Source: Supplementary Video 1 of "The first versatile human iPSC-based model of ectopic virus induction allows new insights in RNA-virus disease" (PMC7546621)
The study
The authors make a human induced pluripotent stem cell line (SFS.1-CVB3ΔVP0-IRES-Venus) in which doxycycline switches on a non-infectious Coxsackievirus B3 genome together with a fluorescent Venus reporter. They differentiate the cells into cardiomyocytes, by activating and then blocking Wnt signalling, to study what viral expression does to them.

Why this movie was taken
It is part of the basic description of the differentiated cardiomyocytes, which are grown as a monolayer in culture. It appears to be a single transmitted-light view with a reddish tint; no fluorescent marker is evident, and the dark spots are not identified. The text cites it before any doxycycline treatment is described, so the cells are probably non-induced, but the caption does not say so. Clone, culture age, frame interval and scale are not given for this movie, and no clock or scale bar is visible in the frames supplied.

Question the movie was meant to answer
Do the cells in the layer show any activity of their own, and if so, where in the field and with what timing?

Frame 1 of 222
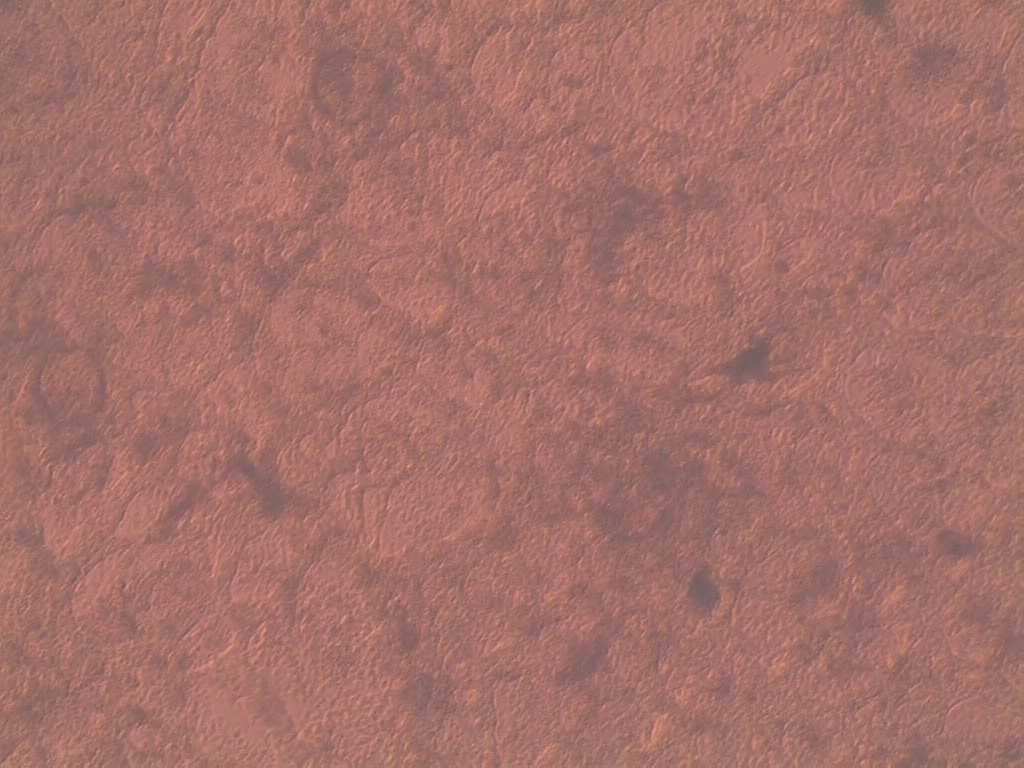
The cells here are human iPSC-derived cardiomyocytes, which have grown into a confluent sheet: granular cytoplasm runs almost unbroken across the field, and only fine curved lines and low folds, probably cell borders or bundles of aligned cells, divide it. Individual cells and sarcomeres cannot be made out, so this view alone does not prove cardiac identity or show how many non-cardiac cells share the layer.

In other iPSC-cardiomyocyte cultures, immature cells depolarise spontaneously, through pacemaker currents and calcium cycling from the sarcoplasmic reticulum. Each action potential opens L-type calcium channels, the reticulum releases more calcium, and myosin pulls on actin to shorten the cell. Gap junctions pass the depolarisation to neighbours, so a well-coupled sheet twitches nearly together, while a poorly coupled one beats in separate patches.

The movie asks which of these, if either, happens here. The cells carry an inducible CVB3 genome but are probably not induced, so any beating would serve as a baseline for later viral effects.

For now the sheet looks continuous and attached, with no obvious gaps. The dark, compact bodies may be dead cells or debris on top, and could act as passive markers of tissue movement. One still frame cannot tell rest from contraction.

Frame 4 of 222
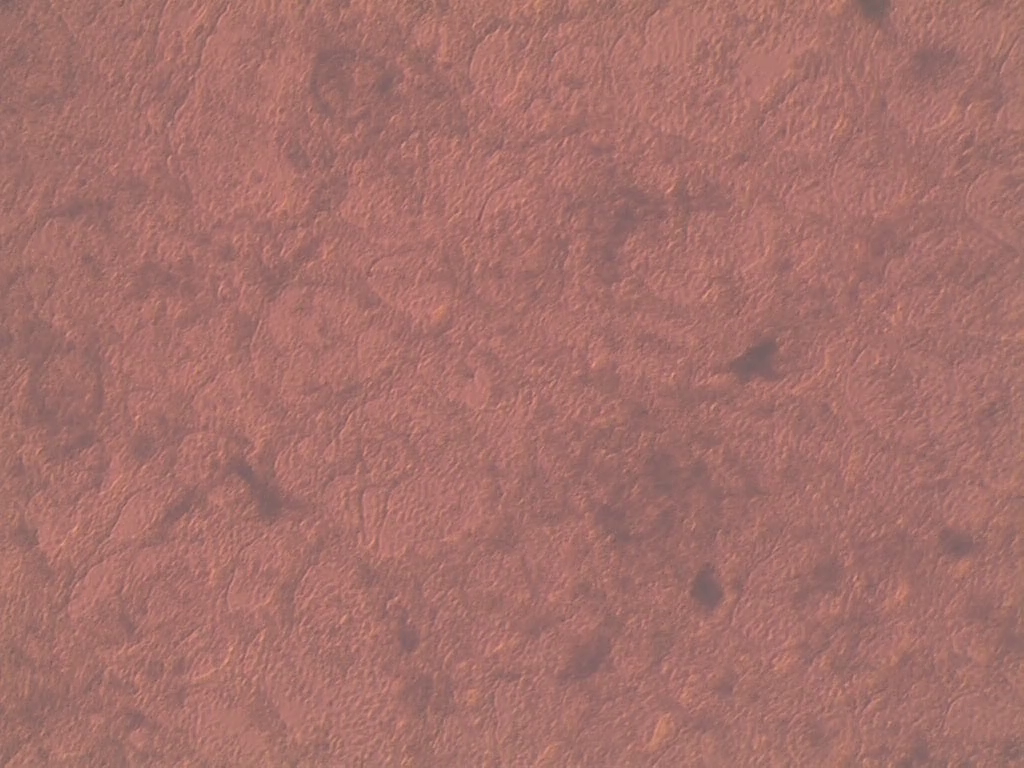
The cell sheet has begun to move, and the pattern suggests that the tissue is deforming under its own force. In the left half, the curved fold below the elongated dark body shifts slightly outward and its edge sharpens, mostly between the second and third frames, while the compact dark bodies on the other side of the field move a little the opposite way. Stage drift would carry everything in one direction, so this small divergence is better explained by active cells pulling on attached neighbours, or by a shortened region between them relaxing.

The ring-shaped structure at the left margin also fades and the local texture changes, as if cells there thicken or tilt through the focal plane, though a slight focus shift could contribute.

Actomyosin shortening after a calcium rise is the likely motor, but calcium is not shown. Without a return stroke or repeat, neither the phase nor a beat can be established, and the origin remains open.

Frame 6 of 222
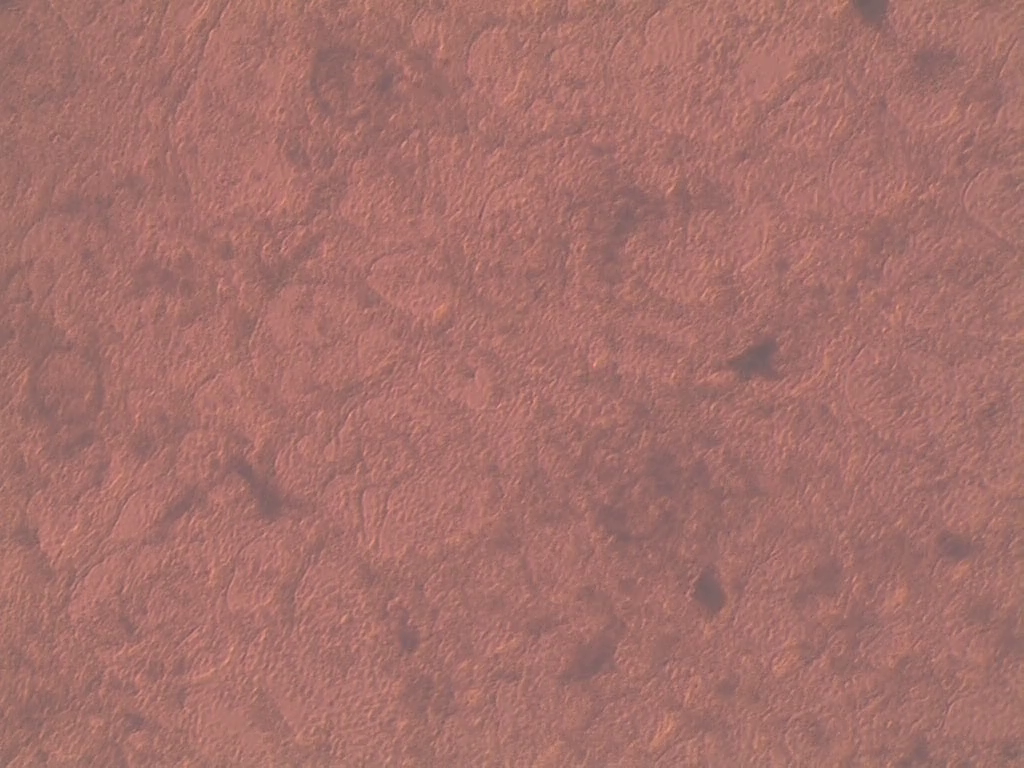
The sheet is still deforming, but now mainly in the half of the field away from the elongated dark body, where cells are probably shortening and pulling on their neighbours. The lower compact body moves outward and sinks, mostly in the last step, its neighbour nearer the margin shifts too, and the body at the field's edge is drawn inward farther than either. The triangular body between them has stopped moving outward, and the elongated one across the field drifts only slightly. Such unequal and differently aimed displacement fits local strain better than stage drift, though uneven stiffness or a loosely attached body could also contribute.

The ring-shaped structure at the opposite margin is still faint, so cells there have not yet regained their earlier height or tilt while the far half is at its most active. This could mean the two sides are in different phases.

The likely motor is still actomyosin, but neither a full stroke nor a repeat is visible. I cannot yet say whether the two sides move in sequence, which would suggest a propagated wave, or are separately active.

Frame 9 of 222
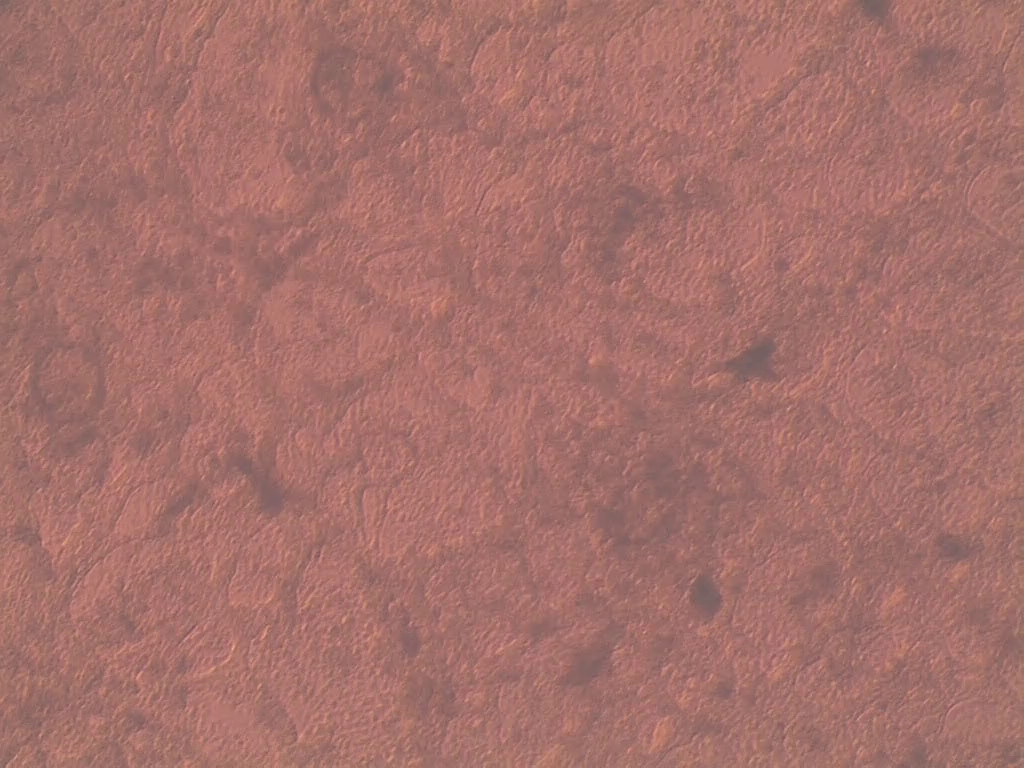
The active zone is leaving the cells around the compact dark bodies and reaching tissue farther across the sheet. The lower and triangular bodies, which had been drawn outward, slide back toward the middle, and the body at the field's edge also reverses, so cells there are probably relaxing. Meanwhile the elongated body near the ring is drawn about four pixels toward the tissue on its far side, most of it in the last step. Local convergence of the texture shows cells shortening there while those near the outer margin lengthen.

So one side lets go as the other starts to pull. That order would fit an excitation passing from cell to cell, each calcium rise switching on myosin a little later than in the cells before, although tissue dragged by a single contracting patch could also move late. The ring's outline firms gradually over these frames as its surroundings are pulled, probably through a change in height or tilt.

The sheet remains continuous. One handover does not establish a rhythm or an origin.

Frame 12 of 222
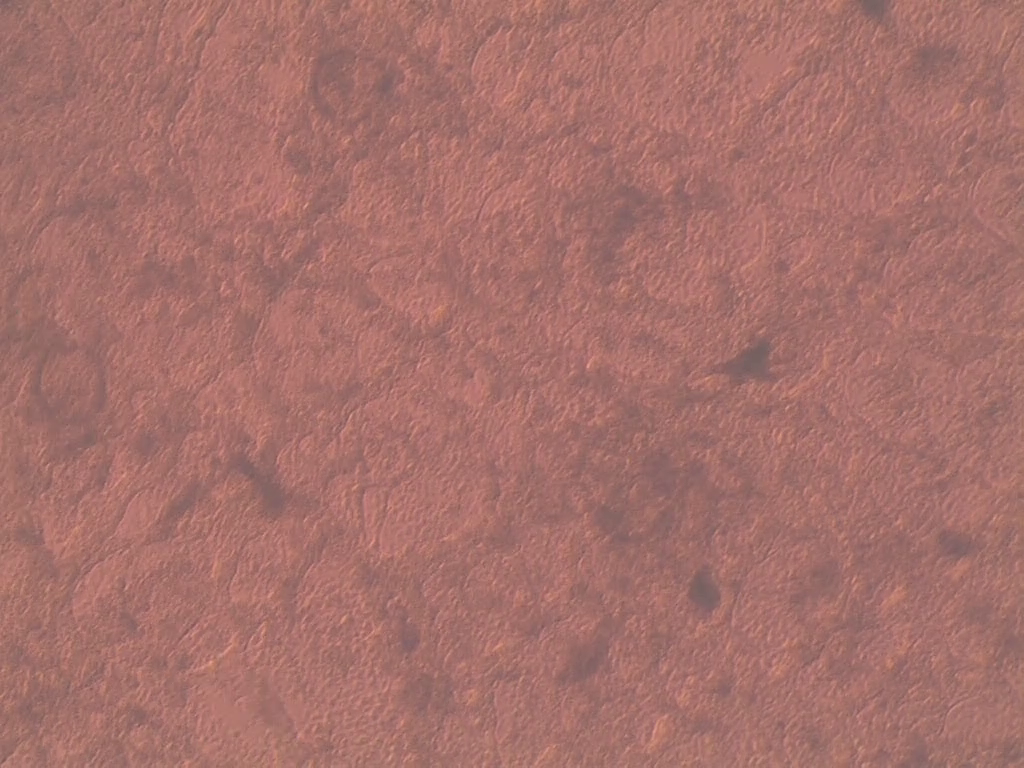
The contraction has now reached the cells around the elongated dark body, which make the largest movement so far. That body is pulled to its farthest point near frames 10 and 11 and springs back sharply by frame 12, while the big rounded patches of cells beside it converge and then spread. Such a quick reversal fits myosin releasing as calcium is cleared, with stretched tissue recoiling elastically, though neither is measured. The rounded patch nearer the middle shifts toward the elongated body in the last step.

Across the field the lower and triangular bodies keep sliding inward and come to rest, so those cells are already between strokes. The ring's outline is clearest at frames 10 and 11, when tissue beside it is pulled hardest, and softens as that tissue recoils.

By frame 12 the dark bodies, the ring and the folds are back almost where they were in frame 1. The sheet has therefore gone through one full excursion, the outer side first and the ring side several frames later. A second excursion is still needed to call it a beat.

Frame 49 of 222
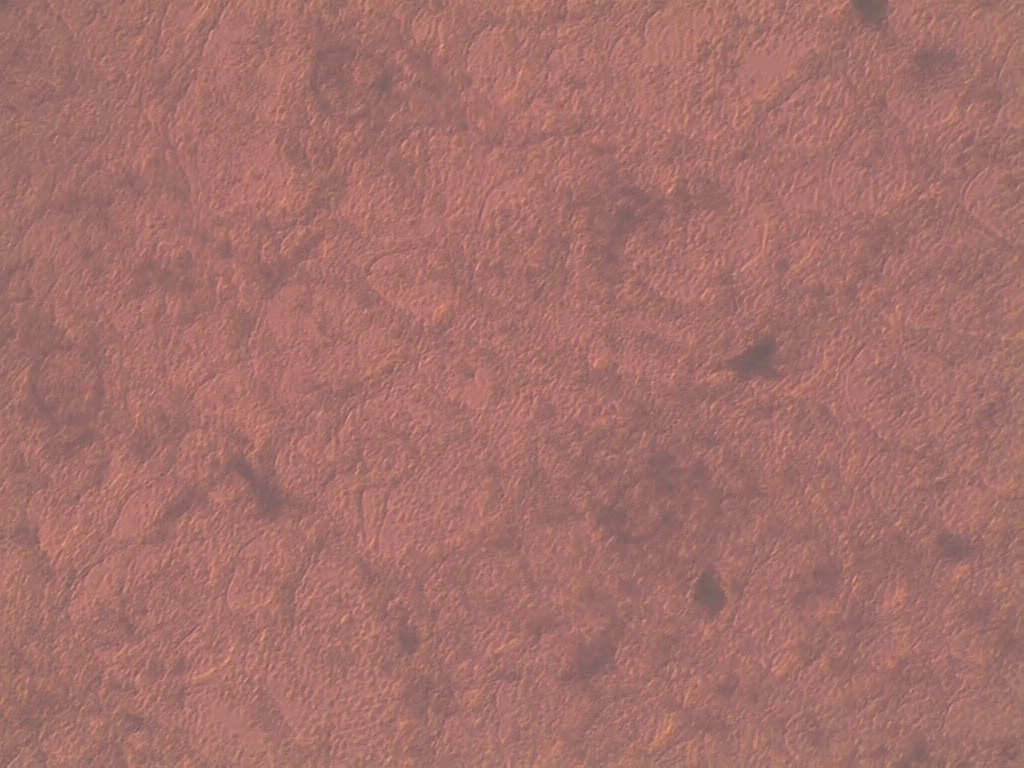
The sheet is contracting and relaxing rhythmically, which fits spontaneous cardiomyocyte beating, and the beat sweeps across the tissue instead of occurring everywhere together. One cycle lasts just under eleven frames. In the latest one the lower compact body leaves its outward position, the elongated body across the field is pulled to its extreme around frame 42 and recoils, and only then do the cells at the outer margin move (about frame 46), followed by the triangular body (47) and the lower and edge bodies (48 to 49). The ring's outline is clearest around frames 41 to 43, with the elongated body's stroke, and soft again by frame 49.

Such ordered delays are what excitation spreading through gap junctions would give, each region's calcium rise switching on its own myosin in turn. Neither voltage nor calcium is shown, so late regions could partly be dragged.

The same regions repeat the excursion seen in frames 1 to 12, so those opposed shifts were different phases of this rhythm. Positions recover after each cycle, which means the layer deforms elastically without lasting rearrangement.

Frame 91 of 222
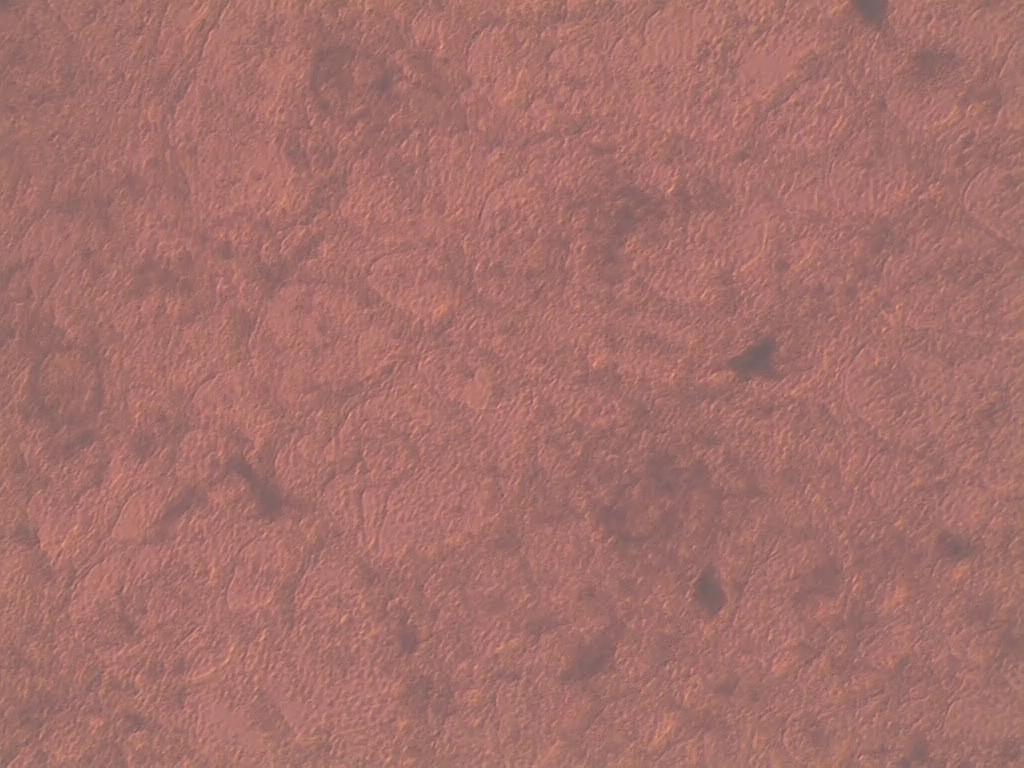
The sheet is still beating at the same pace, and the contraction again crosses it in the same order, as expected if every beat uses the same route through coupled cells. The latest cycle takes about eleven frames. The two compact bodies leave their outward positions by frame 83, and the elongated body near the ring is pulled to its extreme at frames 84 to 85, about twice as far as the compact bodies ever travel. After it recoils, the outer margin moves at 88 to 89 and the compact bodies at 90 to 91. The ring's outline is sharpest with the elongated body's stroke.

The delay from the outer margin to the elongated body is nearly seven frames, well over half a cycle. Purely passive pulling from one contracting patch would move attached tissue almost at once, so sequential activation is the better explanation, with drag adding to it locally.

Dark bodies and borders match frame 49, which lies at nearly the same phase, and the cells show no visible detachment, rounding or migration. Repeated pacemaker depolarisation, or a wave circulating outside the view, could sustain the rhythm.

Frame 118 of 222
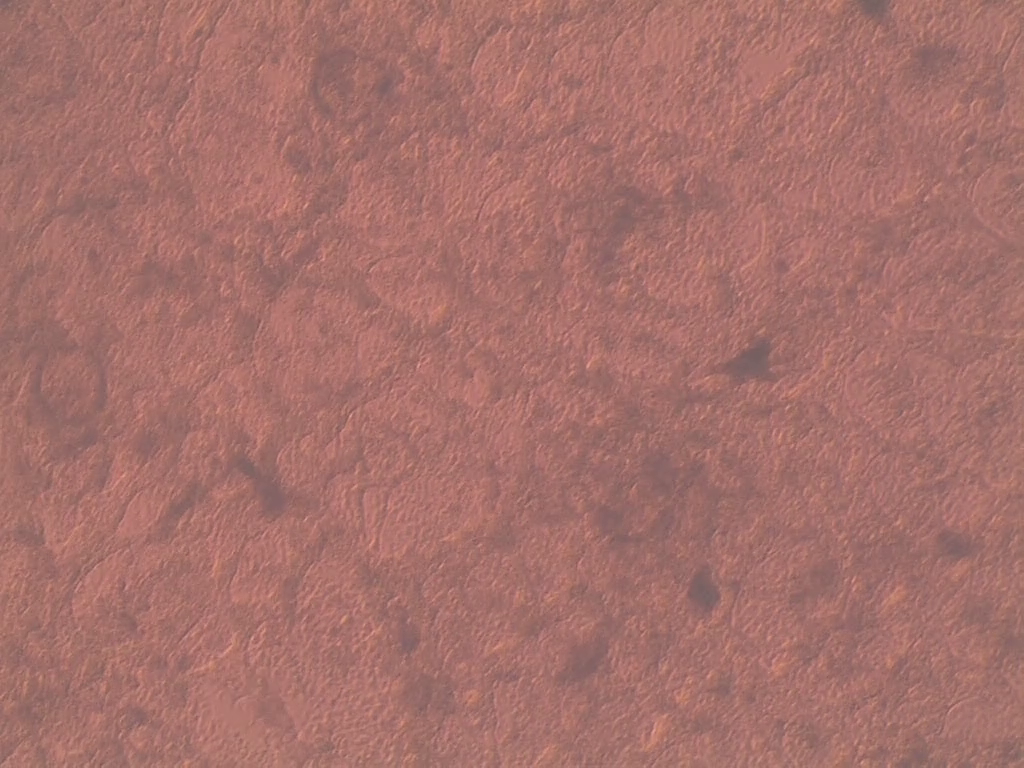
The sheet keeps its steady beat and the same order of contraction, so the cells show no sign of fatigue, detachment or lasting strain. In the latest cycle the outer margin moves at about frame 110, the triangular body at 111, the edge and lower compact bodies at 112 to 113, and the elongated body near the ring at 116 to 117. The compact bodies sit inward now but outward in the previous note; at this pace that is only a difference of beat phase.

The ring cells lose definition while the compact bodies are drawn outward and regain it as the elongated body is pulled, so the two ends of the field are close to opposite phases. Tissue at one end is relaxed or stretched while the other shortens.

Separate pacemakers would probably drift apart, whereas these delays have hardly changed since the first beats. That favours one wave running through coupled cells, by gap junctions with mechanical pull added. Because the earliest movement is at the field's outer margin, the wave probably starts at or beyond that margin.

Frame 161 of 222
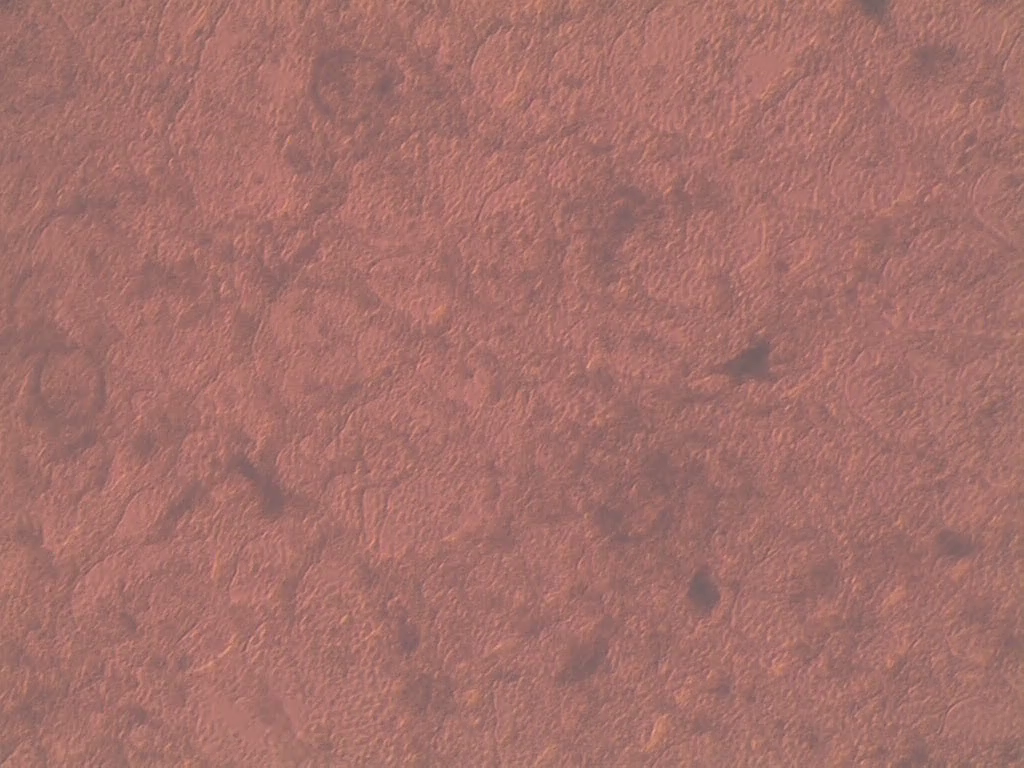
The sheet keeps beating steadily and returns to the same layout after each cycle: frame 161 matches frame 118 at almost the same phase, with no visible fatigue, rounding or loss of attachment.

The contraction still runs in sequence. Cells at the outer margin move at frame 152, the triangular body at 153 to 154, the lower and edge bodies at 155, and the elongated body near the ring at 159. Local convergence and spreading of the tissue follow the same order: cells near the compact bodies shorten while those bodies lie outward, and the tissue between the ring and the middle of the field shortens four or five frames later. Contraction therefore has no single position shared by the whole sheet; the outward state of the compact bodies is contraction on their side only.

The ring stays soft from about frame 152 to 156, when its neighbours are slack, and is clear from 158 to 160 as they are pulled. It probably changes height or tilt with that pull and may be carried passively, because its own area changes little.

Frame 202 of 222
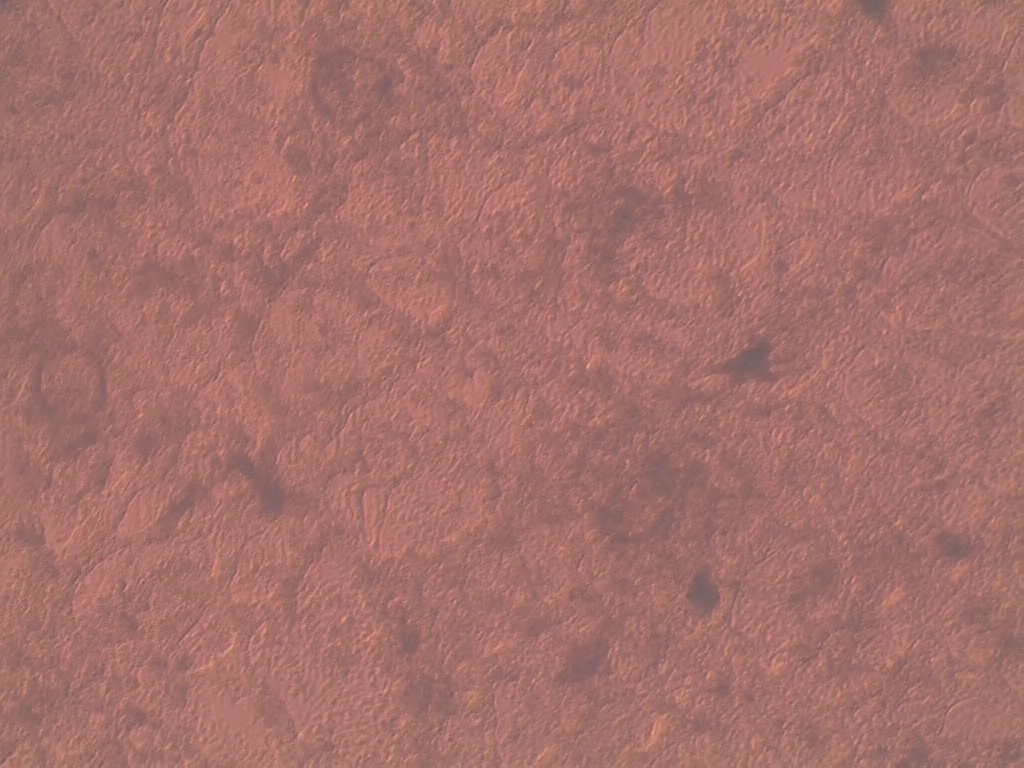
The cardiomyocyte sheet is still beating and resets elastically after each contraction, with no visible loosening or rounding. Cells on the compact-body side keep the same pace of just under eleven frames, although the unknown frame interval prevents a rate in beats per minute.

One thing has changed on the other side. The outer margin moves at about frame 195, the triangular body at 197, the lower and edge bodies at 198, all at their usual delays, but the elongated body near the ring is now pulled by frame 201. Its delay after the margin has shortened by about half a frame to a frame over the last two beats, and the tissue along the route past the edge body is early too. The wave therefore reaches the ring side sooner while its start keeps time, which could mean that partly recovered or weakly coupled cells along that route now conduct better. The cause is not visible.

The ring is clear at the elongated body's strokes, frames 191 and 201, and soft between, as before. Both sides remain locked to one rhythm, favouring electrically coupled cells.

